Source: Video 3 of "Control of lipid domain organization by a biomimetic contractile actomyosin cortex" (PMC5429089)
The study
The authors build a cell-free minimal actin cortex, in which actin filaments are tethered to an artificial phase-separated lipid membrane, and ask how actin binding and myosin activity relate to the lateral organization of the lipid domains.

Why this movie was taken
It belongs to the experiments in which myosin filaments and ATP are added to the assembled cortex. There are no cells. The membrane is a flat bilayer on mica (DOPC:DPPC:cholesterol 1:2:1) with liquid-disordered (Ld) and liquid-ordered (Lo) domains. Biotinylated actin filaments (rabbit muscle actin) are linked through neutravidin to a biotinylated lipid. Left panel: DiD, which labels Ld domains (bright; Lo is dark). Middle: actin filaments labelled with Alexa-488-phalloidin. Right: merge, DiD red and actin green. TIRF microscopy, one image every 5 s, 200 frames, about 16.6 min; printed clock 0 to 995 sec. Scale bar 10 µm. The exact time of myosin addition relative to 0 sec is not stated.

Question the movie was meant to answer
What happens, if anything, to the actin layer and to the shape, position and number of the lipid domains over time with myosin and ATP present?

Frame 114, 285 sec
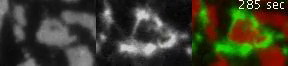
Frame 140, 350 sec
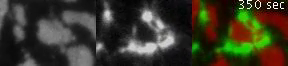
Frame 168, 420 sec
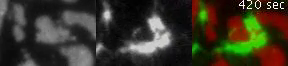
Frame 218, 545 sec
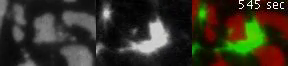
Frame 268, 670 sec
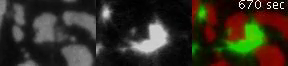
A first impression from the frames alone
Ld signal under dense actin fades in place into intermediate, patchy DiD while the neighbouring Ld body grows. Seen: the toe does not only retract as a sharp edge. As actin packs over it, DiD falls to a dim, speckled level between Ld and Lo, and the body gains area over part of the same period. Inference: crowded Lo-preferring anchors may locally shift the phase balance, squeeze out Ld lipid, and leave unresolved small domains. That would be a composition effect, distinct from mechanical dragging of a boundary.

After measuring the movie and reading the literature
Fluid lipid fades slowly under contracting actin
Under one contracting actin clump a patch of fluid membrane fades over minutes to about a third of its brightness while a similar amount of dye appears in the uncovered part of the domain beside it, but this is clear under only 6 of 12 clumps in that specimen and under none of 4 in a second recording.

The main limit comes first. The effect is strong at one place and does not clearly repeat in an independent recording. Videos 3 and 4 are both crops of Video 1, so three movies are one specimen. In Video 2, the one other field measured, none of four clumps on former Ld stands clearly above optical blur. No Lo marker or FRAP exists, so the cause is untested.

At the place the first reader named, the observation holds. Myosin gathers actin into an L-shaped clump over the toe of the central fluid (Ld) domain. Toe DiD falls from 0.96 to 0.58 as actin reaches its display ceiling, then drains with a time constant near 190 s towards 0.31. Reference Ld and position are steady during the fade. Former Lo under the same clump reads near zero, and blur predicts about zero where 0.4-0.5 is seen. The residual is a standing island with a dimmer moat. The body claim needs trimming: its uncovered part gains about 9%, while the whole half-level component shrinks.

Between about 400 and 600 s covered signal loses 56 units and uncovered signal gains 64, with a constant total. Masking would not brighten the neighbour. This was budgeted for one domain, with hand-set contours.

Across Video 1, 6 of 12 clumps on former Ld clearly exceed blur, including the Video 3 one, against 1 of 22 on former Lo; means are 0.149 and 0.072, p = 0.003. Weaker excess occurs at 10 of 22 former-Lo clumps, so part of the signal is nonspecific. Former-Ld pixels dim under actin mostly stay dim once it leaves (0.33 to 0.32, 12% recover), yet a few regions brighten, and already bright ones gain about 0.2. Some masking or lipid return is therefore possible.

The best account of the Video 3 toe is incomplete expulsion of Ld lipid from membrane anchored to compacted actomyosin, with remnants near or below resolution. That anchor crowding shifts the phase balance is one of two untested causes; fine mechanical mixing would look the same.

The paper describes moving boundaries and thresholds into two phases. It never mentions the intermediate level, though the hole in Fig. 3D is grey. Honigmann 2014 showed that passive actin pinning replaces large domains with fine ones. What is left as new is gradual conversion of existing Ld membrane during contraction, in half the clumps of one specimen. A second specimen with an Lo dye and FRAP under a clump would decide it.

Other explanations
1. Masking (quenching, or membrane lifted out of the TIRF field), about 18%. For: all sites lie under dense actin; several regions brighten on uncovering. Against: the uncovered neighbour gains DiD and most dim pixels stay dim.
2. Blur of neighbouring Ld or actin light leaking in, about 10% for the Video 3 toe, but sufficient for Video 2 (excess 0.01-0.09, rms 0.084) and for about half the Video 1 clumps. Against in Video 3: toe 0.52 versus 0.01 predicted, covered Lo near 0; interleaved acquisition.
3. Clean dragging of a sharp boundary alone, about 7%. For: necks and ingression move this way, and Video 2 is compatible with it. Against: the toe sits at 0.3-0.5 for minutes.
4. Bleaching, drift or focus, under 5%: reference Ld and position stable during the fade.

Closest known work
PMC3957580 (Honigmann 2014; passages opened) is nearest: actin pinned by streptavidin to biotin-lipids, including Lo-preferring DSPE-PEG-biotin, prevents macroscopic domains and leaves fine actin-correlated ones (at most about 90 nm with DOPE-biotin). Same: pinned actin and fine mixed membrane. Differs: passive, on cooling, no myosin. Left as new: gradual conversion of an existing micrometre Ld domain during contraction.
PMC12499385 (passages opened): branched actin prevents domain coalescence on vesicles; no motors or fading.
PMC11940534 (abstract opening only): bacteria disperse ordered domains; no actin.
Köster 2016, cited by the source for Lo area loss under actomyosin: not found, not read.

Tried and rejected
Video 4 as an independent repeat: withdrawn, it matches Video 1 at r = 0.998. It shows two clumps at about 0.3; the large one exceeds blur by 0.2, the small one only by 0.02-0.13. Its early values (before about 250 s) are unusable because a small Ld domain lay in the Lo reference.
Video 2 as a repeat: failed, 0 of 4 (excess 0.09, 0.01, 0.04, 0.07); one former-Lo site there shows 0.09.
First Video 1 blur fit, with mid-level pixels counted as Ld, gave an end difference of only 0.06 between former Ld and former Lo; the stricter fit gives 0.08.
Growth of the whole body: rejected. Bleaching and drift: rejected. First uncovering script returned nothing; rerun in a check. Field-wide DiD total: not attempted.

